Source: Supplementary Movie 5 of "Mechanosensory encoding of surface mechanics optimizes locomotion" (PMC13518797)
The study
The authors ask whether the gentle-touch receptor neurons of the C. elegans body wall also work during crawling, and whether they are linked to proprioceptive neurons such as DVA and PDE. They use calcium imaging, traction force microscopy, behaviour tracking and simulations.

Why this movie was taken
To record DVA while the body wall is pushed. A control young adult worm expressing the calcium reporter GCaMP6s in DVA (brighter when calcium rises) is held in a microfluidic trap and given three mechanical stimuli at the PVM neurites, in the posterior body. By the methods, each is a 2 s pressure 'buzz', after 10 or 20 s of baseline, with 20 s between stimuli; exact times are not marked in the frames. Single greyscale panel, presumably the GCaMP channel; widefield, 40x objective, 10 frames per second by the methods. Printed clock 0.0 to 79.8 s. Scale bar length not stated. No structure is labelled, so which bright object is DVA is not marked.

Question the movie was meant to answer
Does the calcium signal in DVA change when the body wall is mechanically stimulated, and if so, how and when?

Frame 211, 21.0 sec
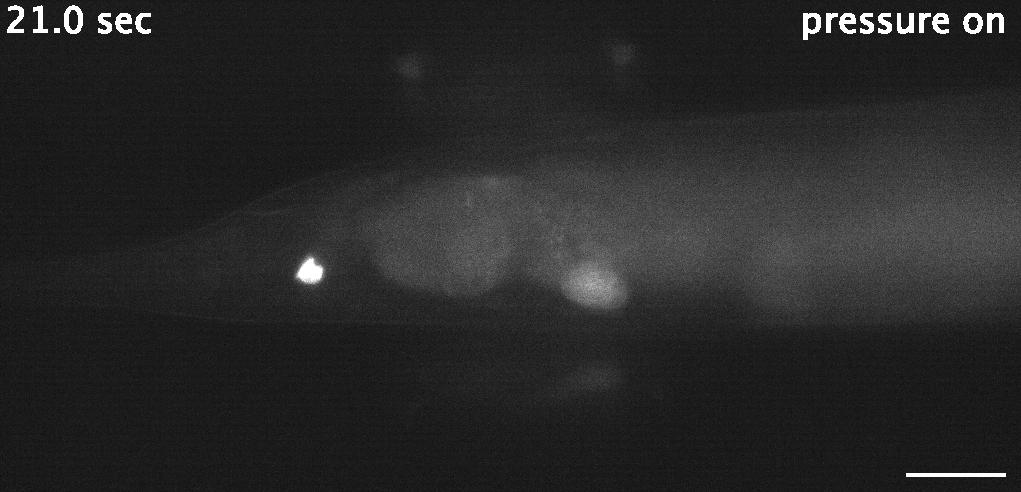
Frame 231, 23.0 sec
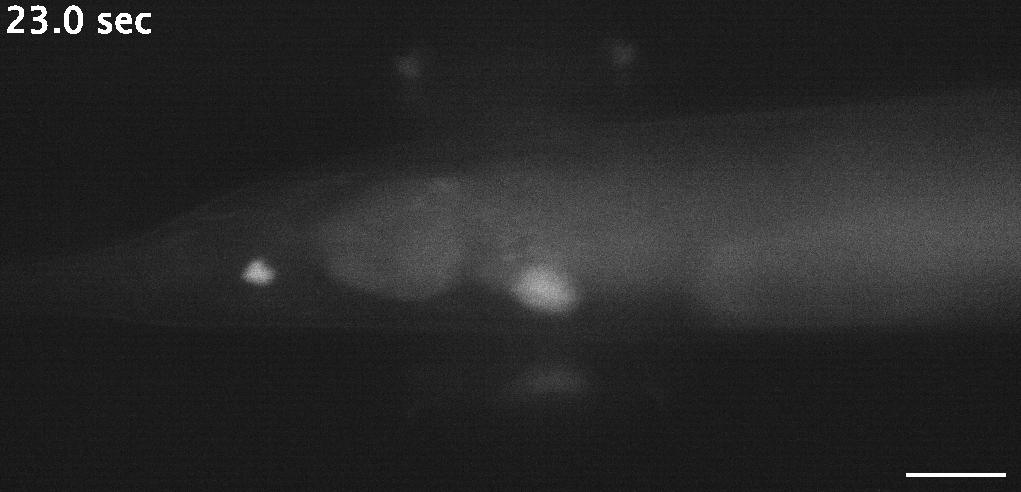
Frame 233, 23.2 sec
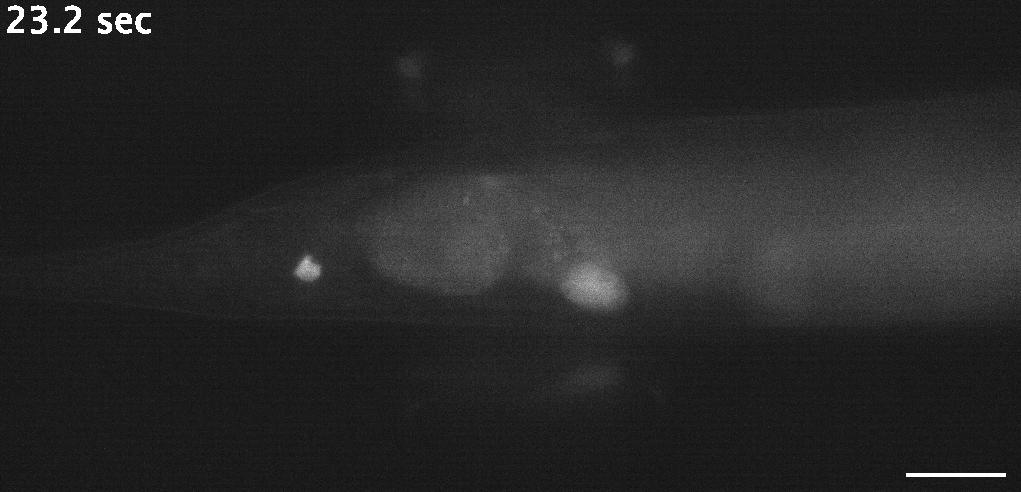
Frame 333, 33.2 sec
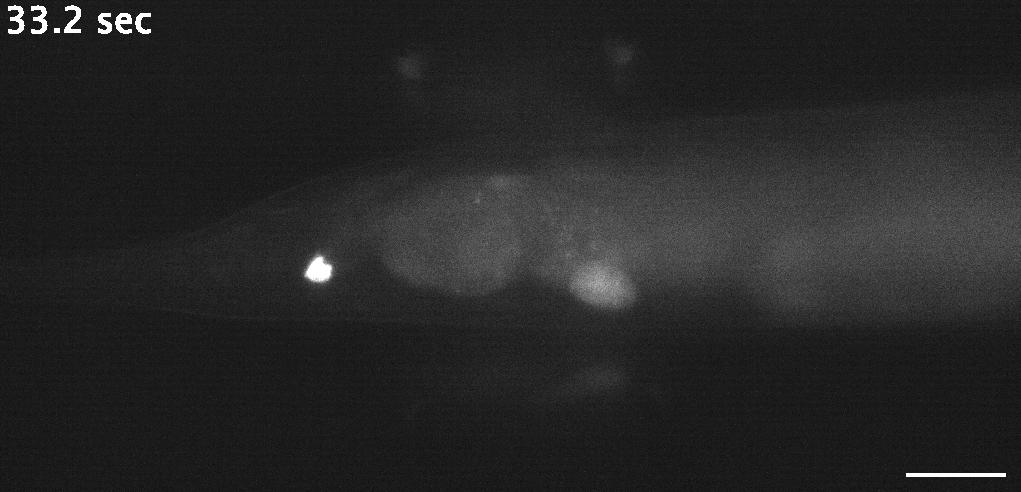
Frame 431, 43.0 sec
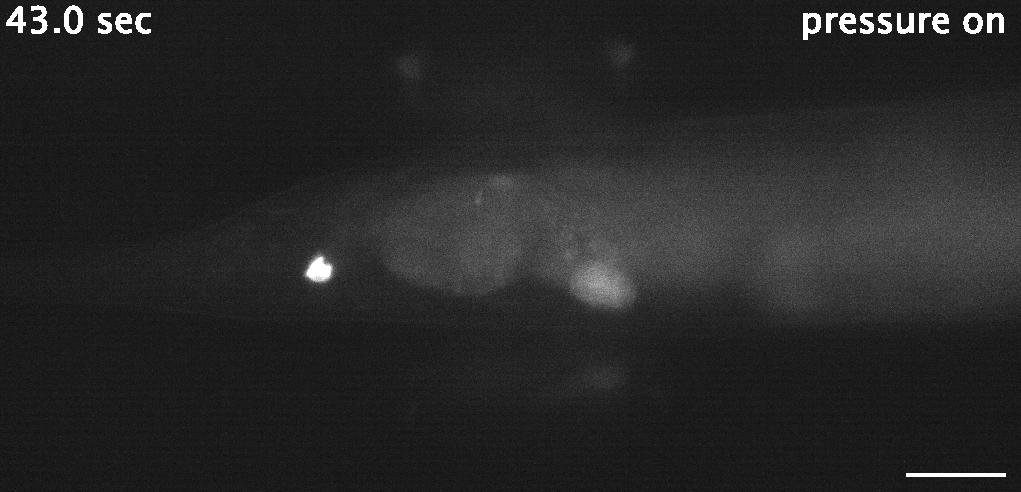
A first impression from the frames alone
Pushing the body wall switches a tonically bright DVA down, three times out of three. Frames: the soma is clipped white when the tail slides at 21.2, 43.2 and 65.2 s. It is unsaturated grey by 22.4, 44.6 and 66.4 s, while nearby granules stay crisp and the bright gut patch does not fade. Established: DVA is a stretch-sensitive proprioceptor, so a simple expectation would be that a push excites it, yet only a fall is visible. Inference: touch input subtracts from sustained DVA activity, through inhibition by touched neurons or tension acting on DVA itself. This would let touch gate proprioception with a negative sign. Clipping hides the true onset, the size of the fall and any brief initial rise.

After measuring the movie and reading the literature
Pushing the worm's side quiets a stretch-sensing neuron
In one trapped worm, each of three pushes on the body made a steadily bright stretch-sensing tail neuron lose about two thirds of its calcium signal within a few seconds, with recovery after two of the three; the source paper already reports this drop.

DVA is a single tail neuron that senses body stretch. In this movie one bright soma, presumably DVA, is clipped white at rest and fades at each push. The first reader saw this correctly: 3 of 3 pushes, in one worm.

What this movie cannot test should come first. It has no reference colour, although the strain carries mKate2, no mutant, no push elsewhere, and the resting signal is clipped. Cause and mechanism are therefore not shown here.

What is seen is firm. In all three pushes the soma is at baseline at 0.2 s, about 0.8 at 1 s and 0.5 at 2 s, then 0.27-0.33 a few seconds after onset; clipping makes these falls underestimates. Elsewhere the steepest 2 s fall leaves 84%. Larger apertures give the same fall, so light is not just spread by defocus; near each minimum the gut patch and tissue texture are within about 1% of pre-push values. The soma goes on dimming after the tail has returned, and recovers after two pushes with little movement, to 95% about 9 s after onset. After the third it does not recover before the movie ends, but a focus jump near 70 s intervenes.

One measurement goes against a simple fall. The unclipped ring round the soma brightens 12-18% in the first push frame, in 3 of 3. The soma is also less sharp during pushes, so blur is the likely reason, but a brief rise before the fall is not excluded.

No other movie shows DVA. In Movie 4 touch and proprioceptive somata brighten after pushes, so dimming is not what a push does to every GCaMP neuron.

The reader proposed inhibition by touched neurons, or tension on DVA itself. The paper favours the first: mec-4 loss, or tetanus toxin in touch neurons, dampens the deactivation. Both PVM and PLM are drawn contacting DVA, so neither the cell nor the synapse is identified, and a share for direct force remains open.

None of this is new. The Results cite this movie for a decrease in DVA that recovers between stimuli, with traces and kymographs in Fig. 4g-j (caption read; image unavailable), and conclude that touch tunes proprioceptive gain. The paper says 'in many cases' and a reviewer stressed heterogeneity, so three of three in one worm overstates the rule. Supplementary Fig. 5a iii-iv seems to have swapped genotype labels: the falling curve looks identical in both panels, as a shared control would (by eye).

Verdict: real, correctly observed, already reported and interpreted by the authors.

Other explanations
1. Motion or focus dimming as the whole cause: 2%. For: tail shifts about 50 px, soma less sharp during the push. Against: falls continue after return; larger apertures, gut and texture agree.
2. Bleaching or display scaling: <1%. Against: full recovery twice; gut stable.
3. Coincident spontaneous switching: 2%. For: small dip near 60 s. Against: matched time courses in 3 of 3.
4. Force acting on DVA itself as the main cause: 12%. For: DVA is mechanosensitive (established) and the tail is displaced. Against: reported TeTx effect. Not separable in this movie.
5. Bright object is not DVA: 3%. For: unlabelled. Against: the strain drives GCaMP from nlp-12, which PMC4148232 describes as limited to DVA (abstract); one tail soma is seen.

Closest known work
Nearest: PMC13518797 (source, opened): same movie, same fall, same interpretation, plus mec-4 and TeTx. Left as new: nothing in the finding itself; only per-push timing.
PMC4148232 (opened at passages): PDE dopamine acts on DVA through DOP-1 and stimulates NLP-12 release; excitatory direction, no push-evoked calcium fall.
PMC4495980 (opened at passages): GLR-2 glutamate receptors in DVA mediate arousal downstream of ASH and touch neurons; excitatory direction, behavioural, no push-evoked fall.
PMC10617738 (abstract opening only): turning neurons inhibit mechanosensory processing; other cells.
Das et al. 2021 (cited by source): DVA proprioceptor activity; not found, not opened.

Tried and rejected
Focus, motion, bleaching, duplicated frames, chance falls, aperture size. Initial rise: template fit found none, but the annulus rises 12-18% in the first push frame in 3 of 3; unresolved, blur or real. Lengthening pauses: pause 2 is shorter than pause 1. Movie 4 as sign control: my pre/on table at 20/42/64 s in a check followed the printed label and is wrong; somata jump near 10.6, 32.6 and 54.6 s, and that movie's label seems misplaced. Fig. 4 image not available.

